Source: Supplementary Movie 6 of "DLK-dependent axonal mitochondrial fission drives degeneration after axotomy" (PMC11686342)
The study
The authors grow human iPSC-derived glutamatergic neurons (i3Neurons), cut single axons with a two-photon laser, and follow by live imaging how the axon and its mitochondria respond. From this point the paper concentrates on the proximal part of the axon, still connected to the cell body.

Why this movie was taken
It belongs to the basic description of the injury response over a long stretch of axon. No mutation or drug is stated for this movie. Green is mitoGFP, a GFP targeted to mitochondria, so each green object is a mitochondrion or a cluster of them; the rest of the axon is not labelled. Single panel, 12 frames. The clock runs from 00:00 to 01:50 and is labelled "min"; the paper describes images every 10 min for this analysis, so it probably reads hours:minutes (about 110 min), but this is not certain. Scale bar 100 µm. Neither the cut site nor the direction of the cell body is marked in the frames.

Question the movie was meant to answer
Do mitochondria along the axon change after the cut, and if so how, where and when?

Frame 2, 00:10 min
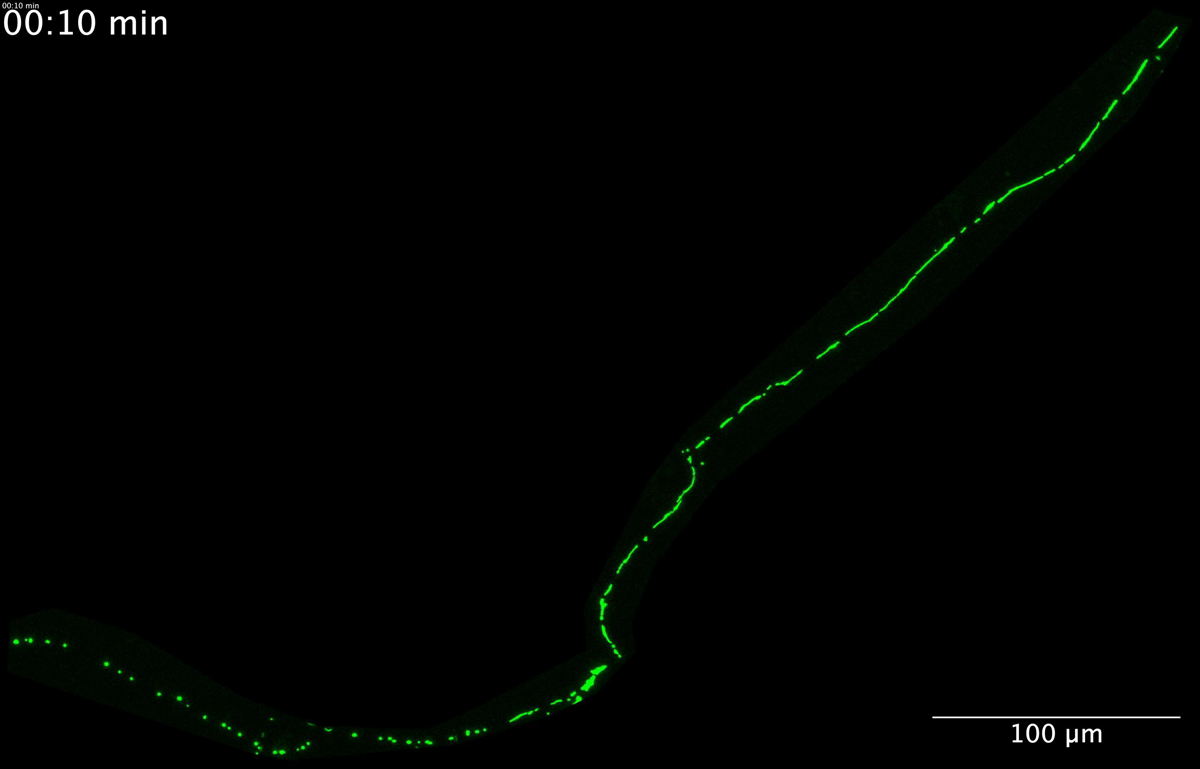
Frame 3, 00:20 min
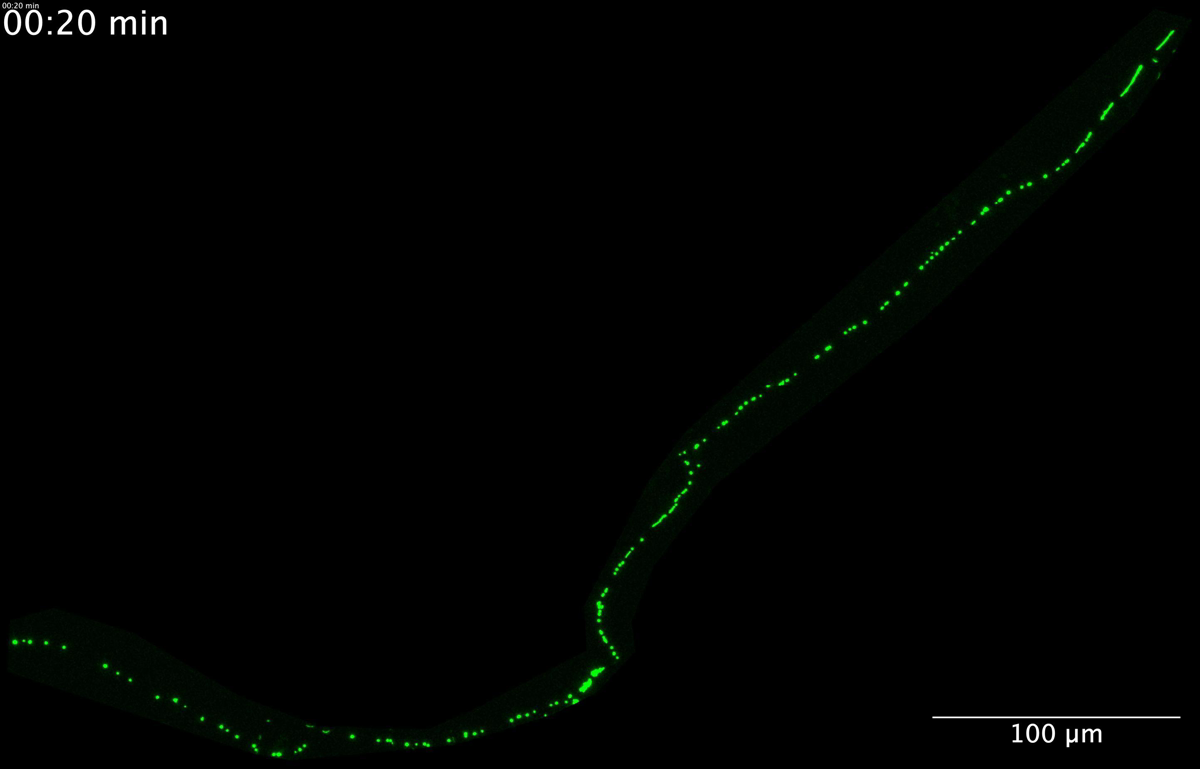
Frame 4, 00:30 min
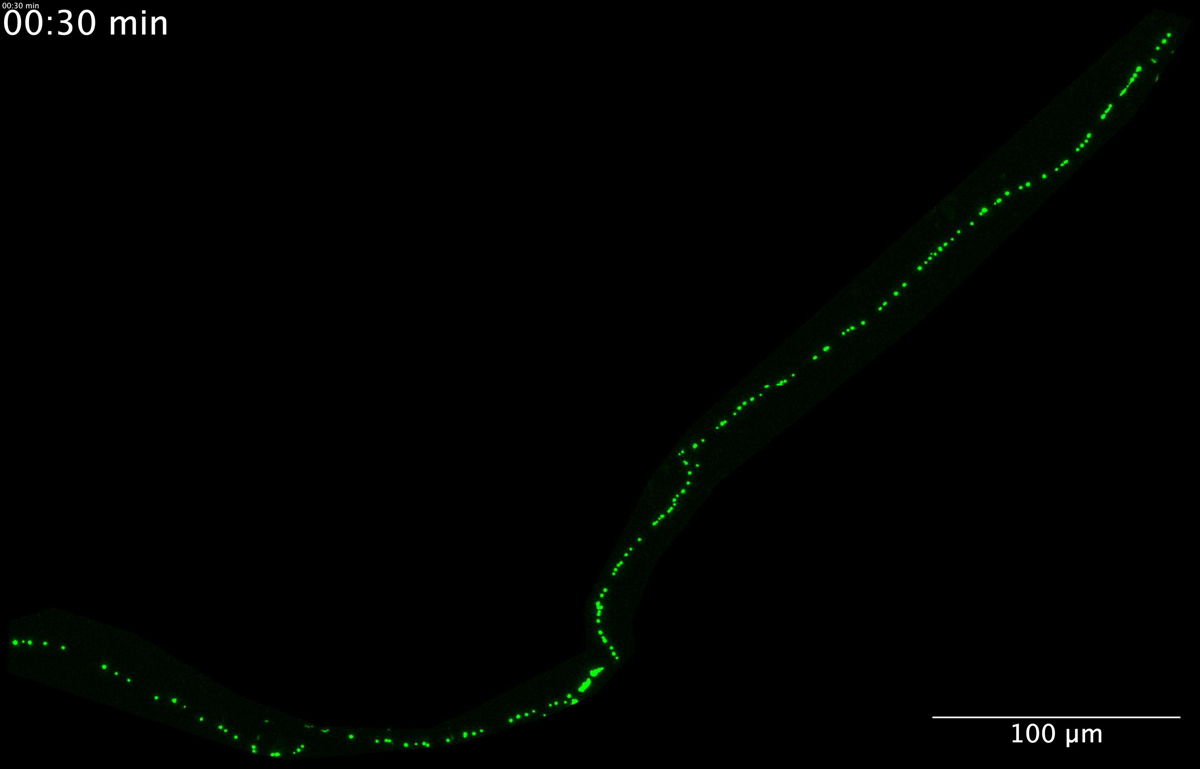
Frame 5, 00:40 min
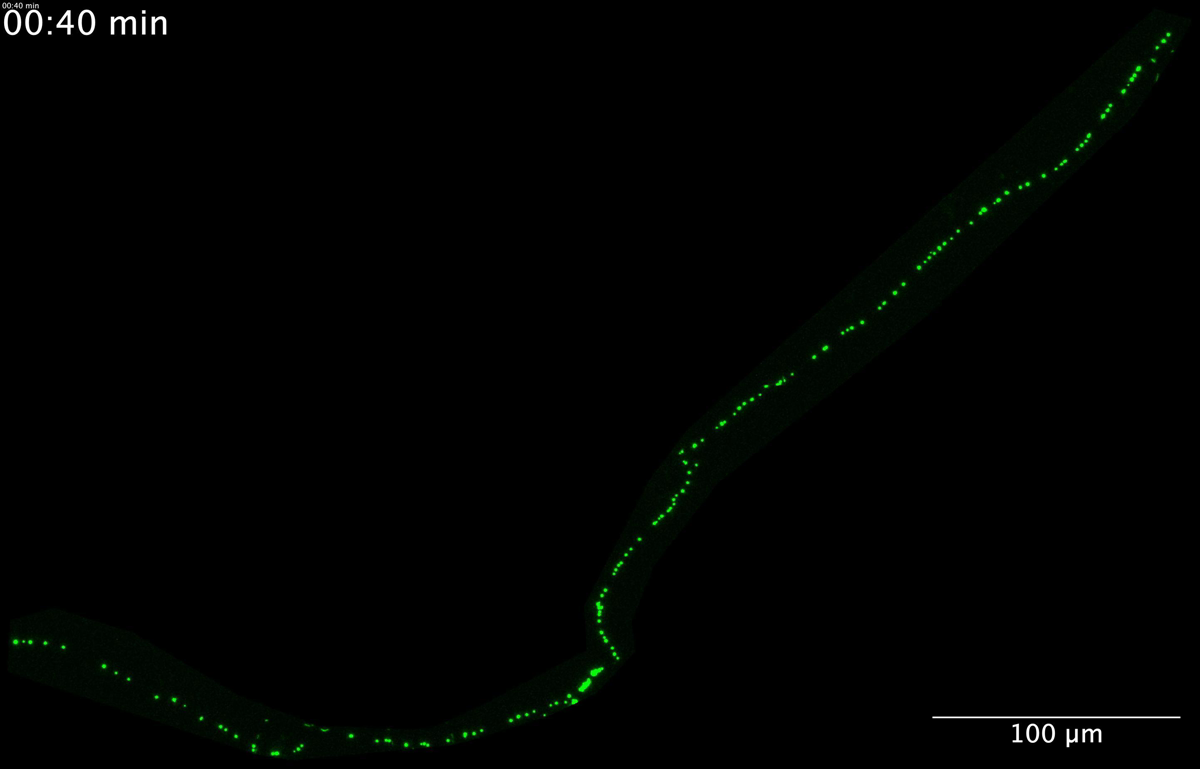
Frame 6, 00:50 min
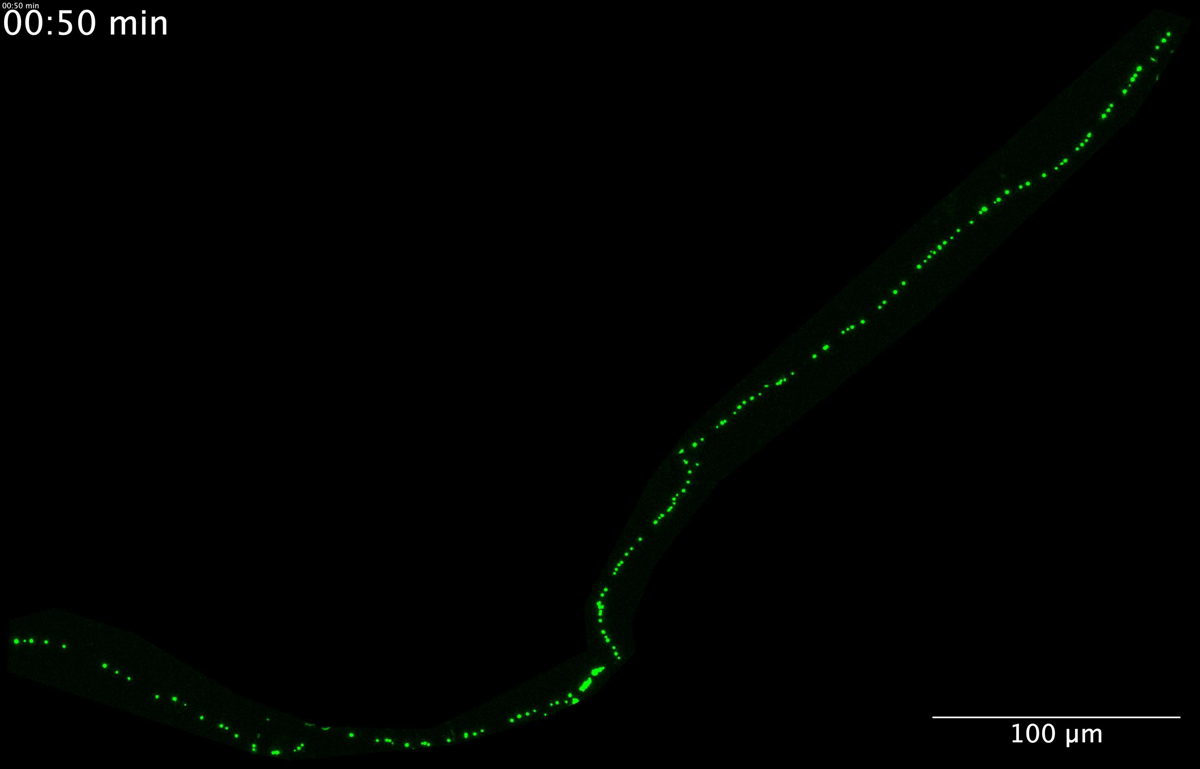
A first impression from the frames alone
Long mitochondria break into rows of similar-sized, fairly evenly spaced beads. Seen: single long rods become chains of several dots of similar size with fairly regular gaps inside the old outline, and at the far end beads stay joined at 00:30 before separating by 00:40. Inference: many near-simultaneous constrictions suggest a pearling-type shape instability of the whole mitochondrion, driven by osmotic or tension change, with division afterwards. Fission at pre-set sites such as ER contacts or nucleoids could also space the cuts. Repeated Drp1 cuts at random places would predict more varied lengths. The spacing was judged by eye.

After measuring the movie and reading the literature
Cut axons: long mitochondria become bead rows
After an axon is cut, long thread-like mitochondria turn into rows of small beads about 3 µm apart, but the spacing is no more regular than random cuts that leave no very small pieces, and in faster movies the gaps within a mitochondrion opened at different times in 5 of 6 cases.

When an axon of a human iPSC-derived neuron is cut, its long mitochondria turn into rows of dots. In this one axon the change is unmistakable: past the bend most rods are intact in frame 2 and beads in frame 3, and the far end follows in frames 4-5. Drift, bleaching and repeated frames do not explain it. Beads are wider than the rods, 1.4 against 1.0 µm at half maximum, so material compacts as well as divides.

The tests that a mechanism would need are missing: no movie shows DRP1, membrane continuity or nucleoids during beading, and DRP1 knockdown has no movie. What follows tests only geometry and timing.

The first reader saw even spacing and similar sizes and suggested pearling. I assigned 73 beads to 15 parent rods, one per 3.3 µm. Within a rod, spacing varies by 33% and bead intensity by 44%. Eight of 14 rods are quite regular (CV 0.21 or less), six are not. Free random cuts would give 49%, so that model fails; random cuts with pieces of at least about 1 µm give 33%. A bead is about 1 µm and closer pairs would not be resolved, so even spacing is not evidence for a preferred wavelength.

At 10 min per frame this movie rarely catches the change. Of 4 rods caught part-way, 1 has all necks narrowing together while joined, as pearling predicts, and 3 are part cut, part smooth. In the 5 s movies, gaps within a rod or cluster began to open 20-85 s apart in 5 of 6 cases and 5 s apart in 1 of 6. Blur makes narrow gaps register late, and some clusters may hold more than one mitochondrion, so staggering may be overstated. Fig. 1e of the paper shows staggered splitting too. BAPTA and DLK-knockout axons, one each, mostly shorten and round, though the BAPTA rod nearest the cut still splits.

The paper already reports and pictures the conversion as calcium- and DRP1-dependent fission. I opened Figs 1 and 2; Fig. 7a and the images of Supplementary Fig. 1 remain unopened. Axotomy-induced, mDivi-1-sensitive fragmentation was known (PMC8209475). Calcium-induced pearling is a published phenomenon with a shorter reported wavelength of ~1 µm and reversal (PMC13627768).

I conclude that rapid, mostly staggered divisions with rounding are the best explanation (inferred, about 65%). Pearling before scission remains possible (15-20%). What is left as new is only the spacing and timing numbers.

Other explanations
1) Whole-mitochondrion pearling first (calcium, osmotic load or tension), then scission of the necks (about 20%). For: beads wider than rods; 1 of 4 mid-change rods with all necks narrowing together; a tiny bead in a thinned tether; 1 of 6 near-synchronous openings. Against: 3 of 4 and 5 of 6 in the same tests; irregular spacing in 6 of 14 rods; ~3.3 µm spacing against a ~1 µm wavelength that a review gives for physiological pearling; no reversal seen. Needed and not available: outer plus inner membrane at about 1 s with DRP1 blocked.
2) Pre-set sites such as ER contacts or nucleoids (about 10%, may overlap). No marker in the movies. The paper finds DLK at ~45% of fission sites (Fig. 2b); spacing is longer than the 1-2 µm nucleoid spacing a review gives. Needed and not available: nucleoid or ER label.
3) Free random cutting with any piece length: spacing CV 0.33 lies below its 95% range; rejected as stated, rescued by a ~1 µm minimum.
4) Focus, drift, bleaching, display: rejected; changes are local and progress along the axon.
5) Imaging phototoxicity (PMC11853634, opening only): unlikely given spatial order and timing locked to injury; no uncut control movie was opened.

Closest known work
PMC11686342 (source; opened): same rod-to-dot conversion, called DRP1-dependent fission; spacing not measured in what I read.
PMC8209475 (passages read; nearest other experiment): axotomy fragments axonal mitochondria, reduced by mDivi-1 in culture and RU360 in vivo; constrictions that reverse are scored as 'attempted fission'; no bead-spacing analysis in passages read.
PMC13627768 (passages read; review of mitochondrial pearling): cites Landoni et al. 2026 and Sturm et al. 2025 for calcium-induced, fission-independent pearling within seconds, wavelength ~1 µm; says static or undersampled beads are not proof of pearling. Similar morphology; differs in spacing and reversal. Primary papers not found in PMC, not read.
PMC4913268, PMC10002508 (openings only): shorter mitochondria in injured axons. PMC11853634 (opening only): pearl-necklace mitochondria from phototoxicity in fibroblasts.
Left as new: only the spacing and gap-timing numbers for these movies, and they do not demand a new mechanism.

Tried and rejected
Drift, repeated frames, saturation, bleaching. Strict regularity: not better than random cuts with a ~1 µm minimum. Strict simultaneity: 3 of 4 mid-change rods mixed, 5 of 6 rods or clusters staggered. Persistent joined beading with fission blocked: BAPTA and DLK-KO movies, one axon each, judged by eye, show shortening and rounding, some splitting, no obvious periodic beading; few long rods, so weak. Not run: spacing in the other movies, a DRP1-knockdown movie (none exists), an uncut control. MOESM8 is not in the list of other movies. Rod limits were hand-set from thresholded profiles; close beads can merge, which lowers apparent irregularity; in some rods beads never separated fully (300-314, 545-556 and 265-279, ratios 0.73-0.87 in frame 5).

